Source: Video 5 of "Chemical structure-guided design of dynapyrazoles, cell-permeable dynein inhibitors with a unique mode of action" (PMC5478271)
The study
The authors redesign an earlier class of dynein-targeting compounds, the ciliobrevins, and test the new compounds on purified human dynein 1 and dynein 2 and in cultured cells. One cell test follows lysosomes in neurites of CAD cells, a mouse neuron-like line that grows neurites in serum-free medium.

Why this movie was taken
It is the solvent control (0.1% DMSO, no compound) for movies of compound-treated cells. Cells were kept in serum-free medium for 24 h, treated with solvent for 60 min, then labelled with 0.1 µM LysoTracker Red, which marks lysosomes, and filmed straight away at 37 °C on an inverted fluorescence microscope. It is a single panel, shown in greyscale: bright spots are LysoTracker signal. Images were taken at 1 frame per second for 1 min; the printed clock (min:sec) runs from 00:00 to 01:00. Many frames in the file are repeats. Scale bar 10 µm.

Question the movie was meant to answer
How do LysoTracker-labelled spots in the neurite behave over one minute when no compound is present?

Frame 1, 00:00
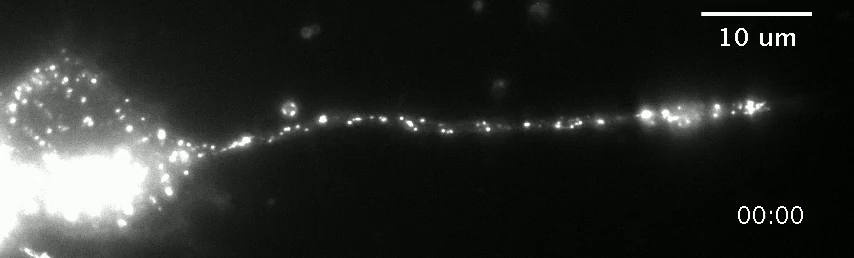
This CAD cell has sent out a thin neurite roughly 50 µm long, and acidic organelles already occupy its whole length. LysoTracker is a weak base trapped at low pH, so it marks lysosomes and probably some late endosomes, without reporting which motors they carry.

In neurites generally, these organelles travel on microtubules: kinesins pull them toward plus ends, and cytoplasmic dynein 1, with dynactin, toward minus ends. If most microtubules here point plus-end-out, as in axons, dynein drives travel back to the cell body. One organelle often carries both motor types, so pauses and reversals are expected. With solvent alone, this cell should give the baseline against which a dynein-directed compound is judged.

At this moment the cell body holds by far the largest pool, dense enough to saturate the camera, with separate lysosomes around it and gathered where the soma funnels into the neurite. Along the shaft they sit nearly in single file, as so narrow a process would require, and they collect again in a distal swelling and near the tip. The elongated signal at the neurite base could be a tubule, several adjoining lysosomes or one moving during the exposure. A single frame cannot say which organelles are moving.

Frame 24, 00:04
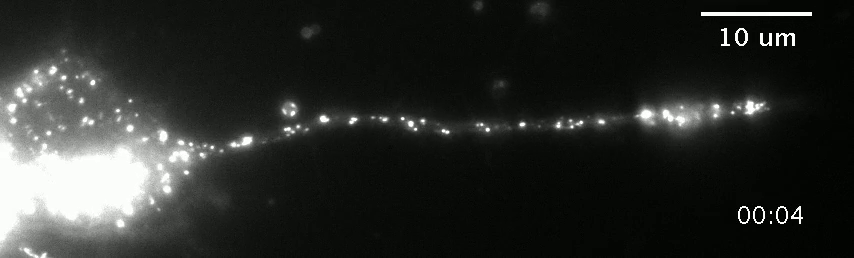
Lysosomes in this control neurite are already moving selectively. Just beyond the neurite base, one small lysosome travels about 1.2 µm toward the tip in three seconds and joins a cluster there, while the organelles around it barely shift. A repeated heading at roughly 0.4 µm/s favours a motor; if microtubules are plus-end-out, kinesin is the likely one. In mid-shaft, two lysosomes end about 0.4 µm closer to the cell body, too short a step so far to separate dynein pulling from tethered jiggling. Most of the shaft keeps its single-file order.

In the soma, individual lysosomes rearrange too. Near its upper edge, separate ones come together into one larger spot, which could be contact, overlap in depth or fusion. One on the neurite side shifts by more than half a micrometre, and another edges toward the dense pool in the last second. Neighbours stay put, so this is not whole-cell drift.

The elongated signal at the neurite base is now more compact, slightly favouring adjoining or moving lysosomes over a stable tubule.

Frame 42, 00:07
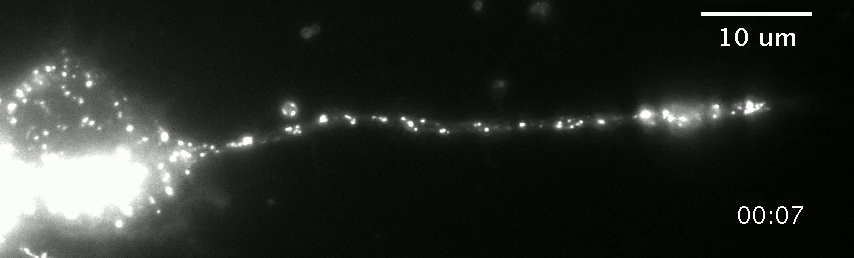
Lysosomes in the neurite keep taking short steps in both directions while most neighbours hold their places. In the proximal shaft, one small lysosome advances about 0.6 µm toward the tip over these three seconds. At the neurite base another moves about 0.4 µm toward the cell body, and in mid-shaft one that began creeping soma-ward earlier continues by about half a micrometre. In the last second a lysosome starts to separate from the soma side of a proximal pair. Opposite headings so close together rule out drift or retraction of the neurite and suggest each organelle is governed by its own motors and tethers, though none of these steps is long enough alone to name a motor.

In the distal swelling, one lysosome at the upper edge fades within about two seconds, more likely by leaving the focal plane than by losing acidity. A nearby compact group loosens into an elongated signal and a separate spot beneath it, probably adjoining organelles sliding past one another in this wider space, though fission cannot be excluded. At the tip, the cluster changes outline along its lower side, but no lysosome is seen setting off toward the soma.

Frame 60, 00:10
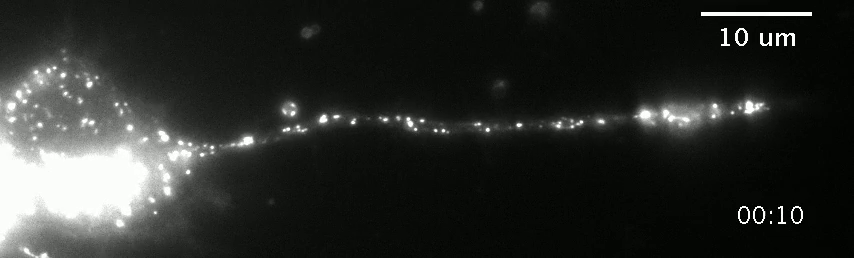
A lysosome in the proximal shaft now makes the clearest soma-ward move so far. It parts from its neighbour and steps toward the cell body in each successive second, covering about 1 µm in three seconds, while that neighbour stays put. The consistent direction favours motor-driven transport over jiggling. If microtubules here are mostly plus-end-out, dynein is the likely motor, although three steps cannot exclude constrained diffusion. The average of roughly 0.3 µm/s is on the slow side of directed lysosome motion in neurites of another cell line, about 0.5 µm/s (PMC8825987), as expected if the motor pauses or meets opposition.

In mid-shaft, a compact signal resolves into two lysosomes. One has been creeping soma-ward since the start, has come up to a stationary organelle and now stands about 0.6 µm beyond it, so passing is likelier than fission. Another, farther out, drifts soma-ward by about 0.3 µm. At the neurite base, a small lysosome also edges toward the soma, while nearer the mover a clump spreads out along the shaft.

Most other lysosomes, including those at the tip, hold position. Motility is therefore selective: organelles sharing one narrow process behave differently, probably through their own motors and tethers.

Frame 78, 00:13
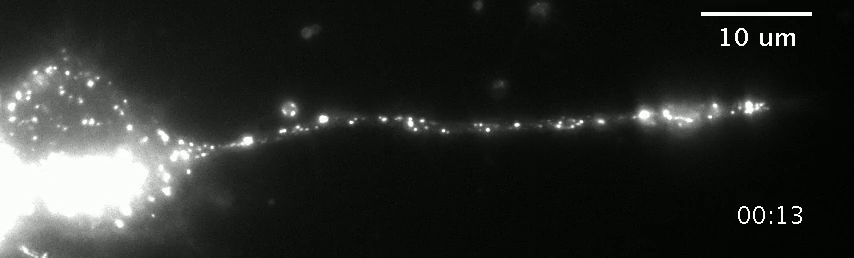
Three lysosomes in the neurite now make directed moves, two toward the soma and one toward the tip. The proximal-shaft lysosome continues toward the cell body and reaches a brighter one that has kept its place: the gap ahead closes by a further 0.6 µm in two seconds, and the two give one compact signal by 00:13. Roughly six seconds of same-direction movement, about 2 µm in all, strengthens the case for a motor, most likely dynein if microtubules are plus-end-out. The compact signal could be contact, overlap or fusion.

In mid-shaft, the lysosome that passed a stationary neighbour keeps going, another 0.8 µm or so soma-ward, closing on the next cluster. On the soma side of the bright stationary lysosome, a small one leaves a group and moves about 1 µm tipward in two seconds, which kinesin would explain under the same polarity. Opposite traffic thus shares the shaft at the same moment.

In the soma, one lysosome moves about 0.6 µm in a second, away from the dense pool, then stays beside a pair; others shift in differing directions. Most shaft lysosomes and the tip cluster hold their places.

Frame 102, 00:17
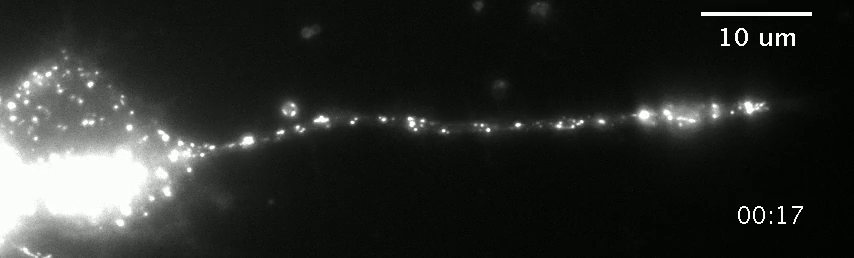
Lysosomes in the proximal shaft now pass one another in opposite directions. The small tipward one slips alongside the bright stationary lysosome, visible beneath it each second, and gains about 1.1 µm in four seconds. Meanwhile the compact signal formed by the soma-ward arrival elongates toward the cell body, which argues against complete fusion into one rounded organelle and fits slow passing, though its identity is lost in the overlap. Even so narrow a process therefore has room for two-way traffic, probably on separate microtubules or sides of one.

In mid-shaft, a dim lysosome also heads soma-ward, by about 0.7 µm over these four seconds. Most other neurite lysosomes hold their places, probably through tethers or opposing motors.

In the soma, at the outer edge opposite the neurite, a bright lysosome parts from a dimmer one that stays behind and moves about 1.3 µm along the cell margin, away from the dense pool. Its consistent heading favours a motor. If the pool surrounds the microtubule-organizing centre, kinesin is plausible, but polarity is not visible. On the neurite side another lysosome shifts by more than half a micrometre and stops beside a neighbour.

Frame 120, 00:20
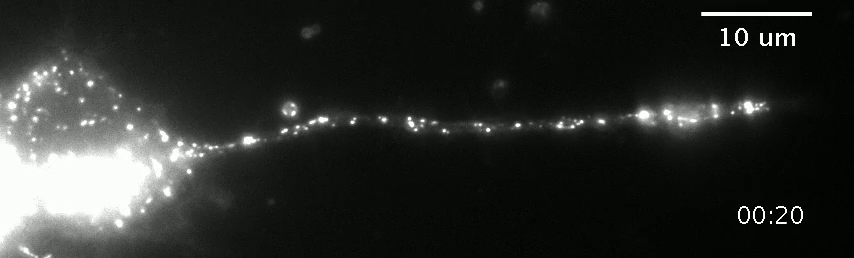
A mid-shaft lysosome now makes the fastest neurite run so far, toward the tip. It comes off the tipward side of a cluster at 00:18, overlaps the next lysosome at 00:19 and stands clear beyond it at 00:20, about 1.5 µm in two seconds. At roughly 0.7 µm/s with one heading this is very probably motor-driven, by kinesin if plus ends point outward. It appears elongated along the neurite at 00:20, as a fast organelle smeared during the exposure would. Farther out, a dim lysosome continues soma-ward by about 0.9 µm, so traffic runs both ways.

In the proximal shaft, the arriving soma-ward lysosome has come out on the cell-body side of the stationary one, now a separate signal roughly 1 µm away. Passing is the simplest reading, although a different cluster member could have left and fusion followed by fission is not excluded. The small tipward lysosome has cleared the same obstacle and slows.

In the distal swelling, a faint thin line extends tipward from the elongated signal at 00:20. It could be a smeared organelle or a thin tubule. The tip cluster and most shaft lysosomes hold their positions.

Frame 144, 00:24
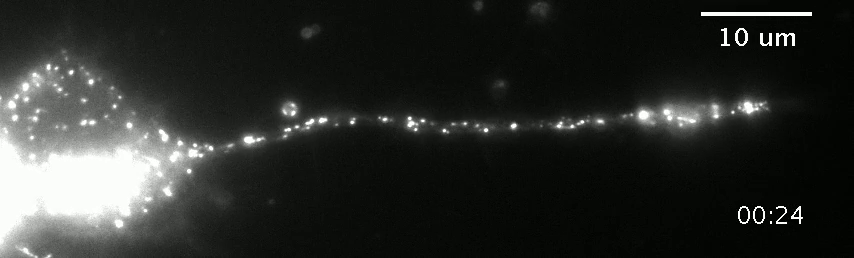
Two lysosomes in mid-shaft now travel toward each other. The one that set off tipward keeps going, about 1.7 µm further in four seconds. From a pair beyond it, a brighter lysosome leaves its partner behind and runs soma-ward, about 1.4 µm, most of it at roughly 0.4 µm/s. By 00:24 they are about 1 µm apart on the same stretch of shaft. Their opposite headings, beside neighbours that do not move, need opposite motors or microtubules of both polarities; dynein for the soma-ward one and kinesin for the tipward one is the simplest guess if plus ends point outward.

Near the neurite base, another lysosome starts soma-ward, by about half a micrometre between 00:23 and 00:24. A bright lysosome beyond mid-shaft ends only about 0.3 µm nearer the cell body, too little to assign. The tip cluster holds its position.

In the soma, movement stays local. At the upper margin, one lysosome shifts about 0.6 µm to join a neighbour and stays. One deep in the soma keeps a faint curved tail for several seconds, too persistent for motion smear: a membrane tubule, or a dim organelle lying alongside.

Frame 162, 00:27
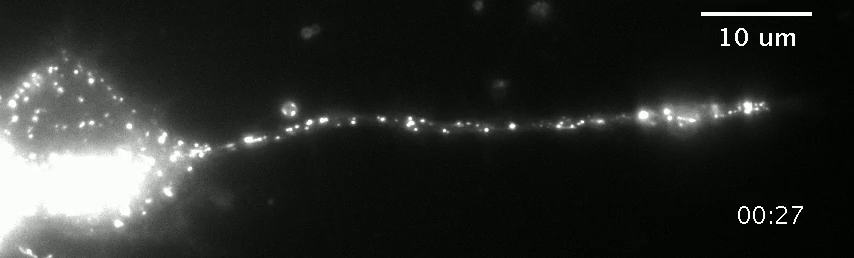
The two mid-shaft lysosomes meet head-on, overlap for about two seconds and come apart again, so the contact is not lasting fusion. At 00:27 a dimmer lysosome lies on the tipward side of the meeting point and a brighter one at it. Their brightness matches the pair before the encounter, so probably the dim one continued tipward past the other, while the bright one stalled. One-second sampling leaves an exchange of roles possible. Stalling at a meeting fits a physical obstacle or a switch in the balance of motors on one organelle.

Near the neurite base, another lysosome moves about 0.7 µm toward the soma. The rest of the shaft mostly keeps its order.

Lysosomes just behind the tip show modest activity. By 00:25 a dim organelle stands in the gap between the tip cluster and the brighter lysosome on its soma side, and it stays through 00:27; it could have stepped out or come into focus. A faint extension also grows tipward from the distal swelling, perhaps another dim organelle or a tubule.

The elongated signal in the swelling keeps its shape, suggesting a tubule or a stable row of touching lysosomes rather than a mover smeared during exposure.

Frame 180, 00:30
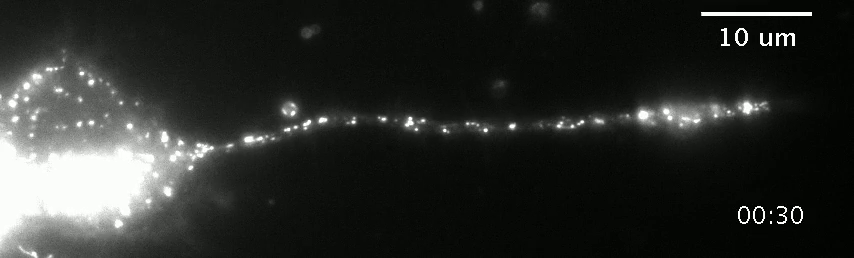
The brighter mid-shaft lysosome now moves tipward, the way the other came from and opposite to its earlier soma-ward run. It gains about 0.8 µm between 00:27 and 00:30, with the dimmer one ahead of it by half a micrometre, and both close on the lysosome left behind at 00:23. If brightness has tracked it correctly through the encounter, one organelle has reversed within a few seconds, as cargo carrying both kinesin and dynein does in reconstituted systems (PMC10662051). Two organelles swapping roles remain possible.

Other neurite lysosomes also travel: near the base one continues soma-ward by about 0.4 µm, and in the proximal shaft the small tipward lysosome resumes, gaining about 0.7 µm. Most neighbours stay put.

In the distal swelling, the elongated signal slides roughly 0.3–0.4 µm tipward while the lysosome just beneath it does not move, and by 00:30 a faint constriction divides it. Adjoining lysosomes moving slightly apart explain this better than one stable tubule. Behind the tip, the dim organelle creeps slightly soma-ward or shifts in depth.

Halfway through, transport without compound is selective but clearly runs in both directions along the shaft.

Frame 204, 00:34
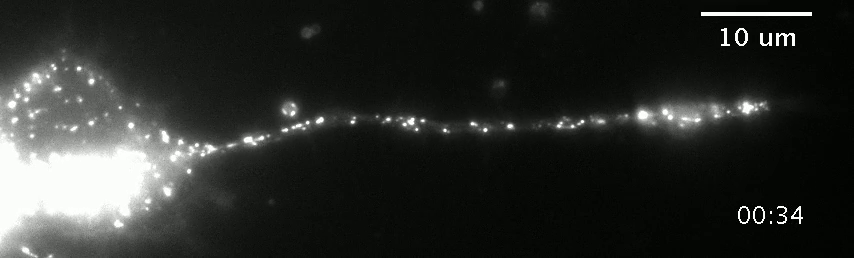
A small lysosome in the proximal shaft now makes a clear tipward run. It reaches a bright stationary pair at 00:30, emerges on the far side at 00:31, crosses the open stretch ahead and comes up against the next cluster by 00:34, about 3.3 µm in four seconds. At roughly 0.8 µm/s with one heading, this is motor transport, by kinesin if plus ends point outward. It is very probably the organelle that slipped past the bright lysosome near 00:15, paused, and set off again, so passing one obstacle after another seems ordinary here.

Near the neurite base, another lysosome runs the opposite way, about 1.8 µm soma-ward, sliding alongside a bright cluster without merging with it; dynein would explain this under the same polarity.

Where the soma funnels into the neurite, a crowded group loosens into several distinct organelles, so much of the crowding is contact or overlap rather than stable fusion. Deeper in the soma, one lysosome elongates and moves about half a micrometre away from the neurite while its neighbour stays.

Tip lysosomes hold position.

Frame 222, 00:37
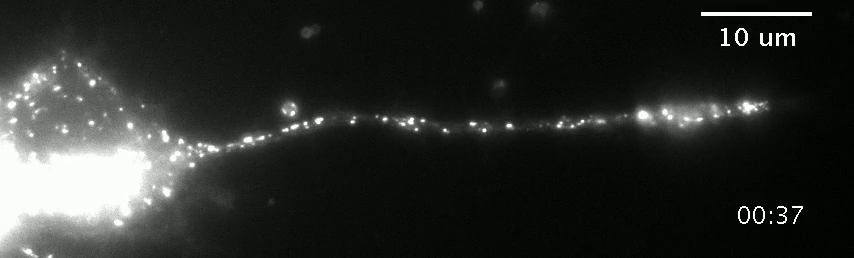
Lysosomes continue directed moves in both soma and neurite. Beside the bright cluster at the neurite base, the soma-ward lysosome clears it and gains another 1.1 µm in three seconds. It has kept the same heading since 00:23, covering about 4 µm in all, too persistent for diffusion and most simply explained by dynein if plus ends point outward. In the shaft, the small tipward lysosome passes under the next bright organelle at 00:35 and reaches another cluster by 00:37, about 1.4 µm farther, where it merges in outline.

In the soma, the lysosome that set off away from the neurite at 00:34 continues for about 0.9 µm over two seconds, then halts beside a dimmer one, a run ended by contact, tethering or motor detachment. Nearer the outer margin, a bright lysosome appears to leave its curved-tailed neighbour, jumping roughly 0.7 µm away from the dense pool in the last second. The tail stays behind, so it does not belong to the mover. At the upper edge, two lysosomes merge into one signal and separate again, so this was overlap or contact.

Most of the remaining shaft, swelling and tip lysosomes keep their order.

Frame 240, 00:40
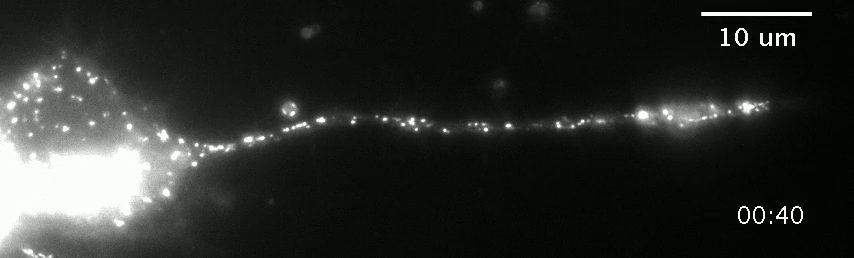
Where the neurite leaves the soma, the soma-ward lysosome finishes its run. It steps about 0.5 µm in each of the next two seconds and then joins a dim group at the neurite mouth. Followed back to 00:23, it has travelled about 5.5 µm in 16 seconds, averaging near 0.35 µm/s and sliding past a bright stationary cluster on the way. That is strong evidence for a motor, dynein being the likely one if plus ends point outward. The compact cluster it joins opens into a short row by 00:40, again suggesting touching organelles rather than fusion.

In mid-shaft, a compact signal breaks into three between 00:38 and 00:40: one part stays, one shifts about half a micrometre soma-ward and one stands about 0.6 µm tipward. Separate organelles pulled in opposite directions fit this better than fission. In the swelling, the bright end of the elongated signal slides about 0.4 µm tipward.

In the neurite-side soma, a small lysosome moves about 0.7 µm in one second toward a pair near the lower margin and is no longer separate by 00:39.

Other shaft lysosomes and the tip cluster hold position, so transport remains selective.

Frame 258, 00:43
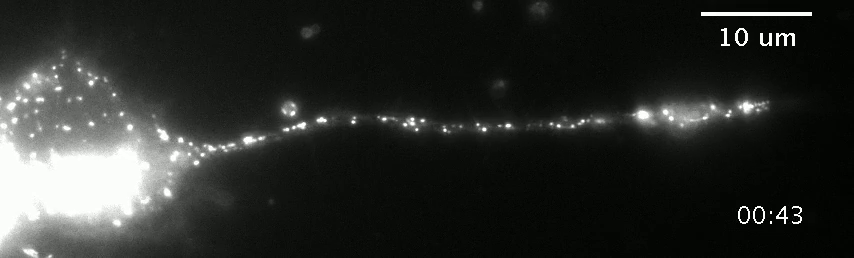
Lysosomes in mid-shaft now disperse in both directions from one place. The tipward one passes over its stationary neighbour and covers about 1.5 µm in three seconds, while a second moves about 0.8 µm soma-ward and a dimmer one leads it by up to a micrometre. Sustained, opposite headings from a single cluster point to kinesin and dynein acting on different organelles, or to microtubules of both polarities. Between mid-shaft and the swelling, another lysosome breaks from a bright pair and steps soma-ward.

In the distal neurite, a lysosome sets off from just beyond the swelling toward the tip, about 1.1 µm by 00:43, so organelles reach the distal end actively.

At the neurite mouth the steps are shorter: one small lysosome moves about 0.5 µm toward the soma over two seconds, then stops. The row beside it loosens and resolves into several smaller parts, supporting touching organelles over lasting fusion. Near the lower soma margin, an elongated signal separates into two lysosomes about 0.7 µm apart by 00:41, and they touch or overlap again at 00:43.

The tip cluster and many shaft lysosomes hold position, as expected if tethers or opposing motors restrain them.

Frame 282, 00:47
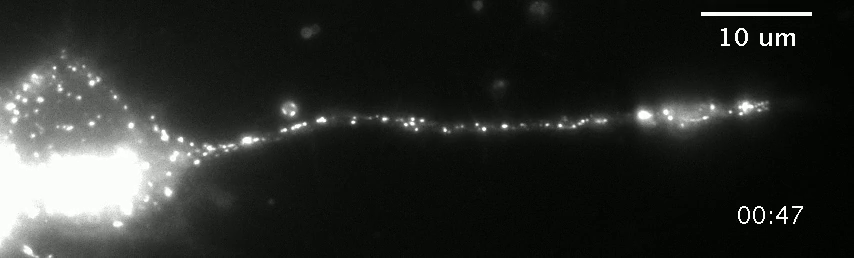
Lysosomes cross in mid-shaft again, and one arrives at the tip. The tipward lysosome reaches a large bright one at 00:44, overlaps it for about two seconds and emerges beyond it at 00:46, gaining about 2 µm in four seconds at 0.5 µm/s. The large one itself now moves slightly soma-ward. Its brightness is unchanged after the crossing, so passing is far likelier than fusion. In the distal neurite, the other tipward lysosome slides past a stationary neighbour at 00:44 and joins the lower side of the tip cluster by 00:47, about 2.4 µm from its start. Such deliveries, probably by kinesin if plus ends point outward, would help build the cluster.

On the neurite-side soma margin, a lysosome steps about 0.8 µm toward a neighbour by 00:45, then retreats about 0.5 µm. If this is one organelle, opposing motors taking turns would explain it, though elastic recoil from a tether is possible. A faint thin strand deep in the soma persists for several seconds, so a membrane tubule is plausible.

Most other shaft and tip lysosomes shift only slightly.

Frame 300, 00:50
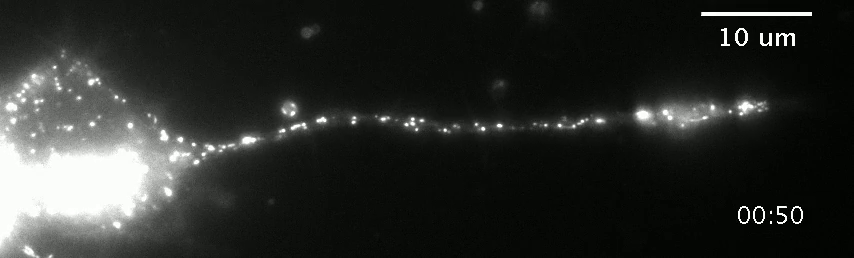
Lysosomes move both ways along the shaft while their neighbours stay put. The tipward one beyond mid-shaft continues about 1.1 µm in three seconds. The large bright one it passed now creeps soma-ward, about 0.5 µm, a little each second. In the proximal shaft, a dim lysosome runs soma-ward at about 0.5 µm/s and reaches a bright stationary pair. In the distal swelling another dim organelle creeps about 0.5 µm soma-ward, while the brighter lysosome just tipward of it does not move. The stationary neighbours rule out whole-neurite drift or retraction.

If plus ends point outward, dynein would drive the soma-ward moves. The slowest of them, near 0.15–0.2 µm/s, may be motors working against drag, a tether or opposing kinesin, and large size could add to the drag.

The tip cluster and the lysosome behind it hold position, with small organelles beyond the cluster's bright core staying separately resolved. The elongated signal in the swelling keeps its bright end and thin tail, leaving a tubule possible. On the soma margin, one lysosome dims and spreads into two faint parts by 00:50, from overlap resolving or a focus change.

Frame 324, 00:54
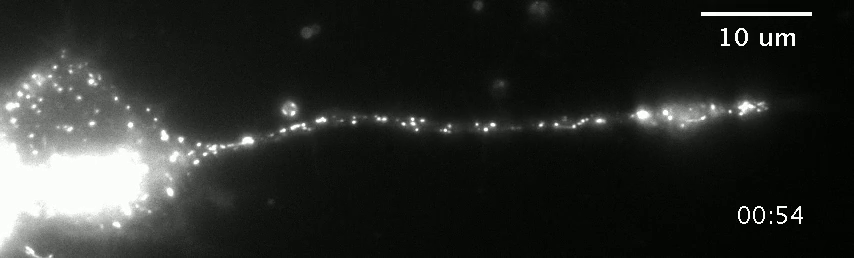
Lysosomes meet from opposite directions again, this time between mid-shaft and the swelling. The tipward one reaches a soma-ward one at about 00:51 and their signals merge. By 00:54 the brighter part has shifted about 0.4 µm toward the soma; whether the tipward organelle has stopped or been passed is not yet clear. Nearer the soma, the large bright lysosome keeps creeping that way, about 0.6 µm more, at a nearly constant 0.15 µm/s.

In the proximal shaft, a dim lysosome emerges on the soma side of a stationary pair by 00:52 and advances about 1 µm in two seconds, very probably the one that reached the pair at 00:49. Closer to the base, a faint lysosome moves about 1 µm toward the tip. Dynein and kinesin, respectively, are the likely drivers if plus ends point outward.

At the neurite mouth, one lysosome advances about 0.5 µm tipward in small steps; its neighbours only shuffle. On the soma's upper margin, the two faint parts seen at 00:50 sharpen into distinct lysosomes, which favours two organelles over fission. The tip cluster stays put.

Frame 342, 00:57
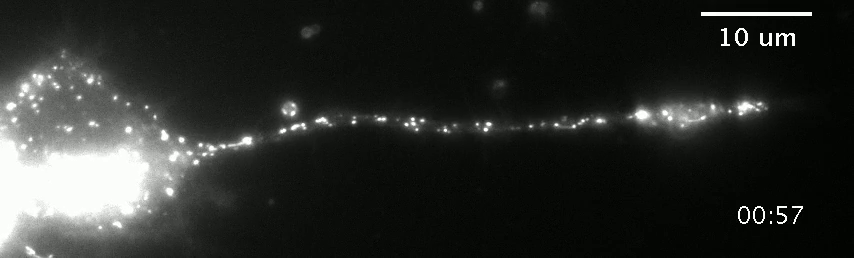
Lysosomes in the shaft now run clearly toward the soma. From the merged pair beyond mid-shaft, one lysosome leaves soma-ward and covers about 0.9 µm in three seconds, while a dimmer one stays where they met, so the meeting was contact rather than lasting fusion. In the proximal shaft, the dim soma-ward lysosome gains another 1.1 µm in two seconds and reaches the bright stationary organelle at 00:56. The large bright lysosome in mid-shaft draws alongside a stationary neighbour. If plus ends point outward, dynein would drive all three. Nearer the base, a faint lysosome meanwhile goes the other way and joins a cluster tipward of it.

In the soma, a dim lysosome heads toward the dense pool. It merges in outline with a bright stationary one at 00:56, then stands separately on its far side by 00:57, about 1.2 µm from its start, having probably slid past. At the pool's edge, another moves about 1.1 µm away from the neurite over three seconds while its nearest neighbour barely moves, so the soma as a whole is not drifting.

The tip cluster stays put. Motility is selective, but runs of a micrometre or more are common without compound.

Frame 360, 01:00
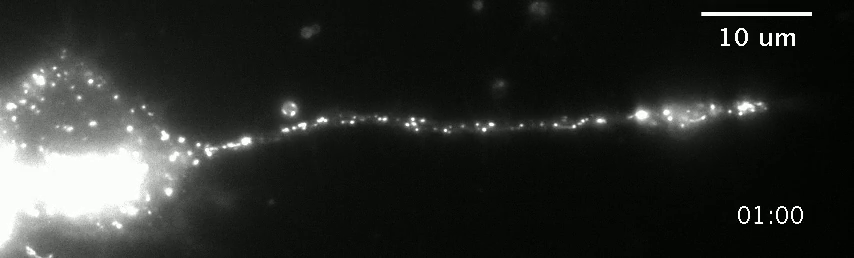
Lysosomes still travel both ways in the final seconds. Beyond mid-shaft, the soma-ward one gains another 0.9 µm at a steady 0.3 µm/s. In the proximal shaft, a small lysosome leaves the bright stationary organelle and moves about 1.1 µm toward the tip. The large bright lysosome, which had crept soma-ward until it lay beside a neighbour, backs off by about 0.3 µm; contact, recoil or a motor switch could explain that. At the neurite mouth, several lysosomes draw together into one compact group.

Within the tip cluster, one small lysosome creeps roughly 0.5 µm soma-ward over about two seconds, then pauses against the bright core. The core and the isolated lysosome behind it stay put, so the neurite is not retracting. In the swelling, the elongated signal keeps its bright end and curved tail.

Over the minute, this control cell shows many nearly stationary lysosomes, probably tethered or held by opposing motors, among which others make runs of about 1–8 µm in both directions, passing one another and the stationary ones. None crosses the whole neurite. Loss of such runs would be the informative change with a dynein-directed compound, but that needs many cells.

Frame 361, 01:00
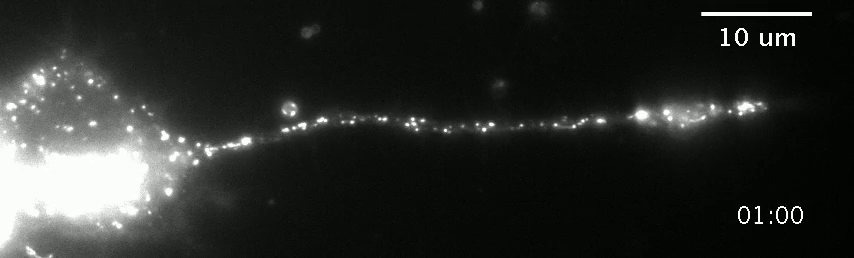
The lysosomes show no further change, because this is the same 01:00 image repeated. Their stillness here is not a pause and says nothing about tethering or motor activity.

The image does show one feature of the distal shaft more closely. Two bright lysosomes about 1.5–2 µm apart are joined by a faint, thin, slightly bowed strand, with a short row of separate organelles just tipward of it. The strand could already be made out at the start of the movie, so it is not a smear of something moving. It could be a membrane tubule drawn out from one lysosome, as lysosomal kinesins do in other cells (PMC10203878), or a line of dim organelles blurred together. Its persistence while traffic flows nearby leaves both open.

The conclusion for this control cell stands: many lysosomes stay nearly in place, while others make directed runs of one to several micrometres in both directions, with none followed over the whole length of the neurite.

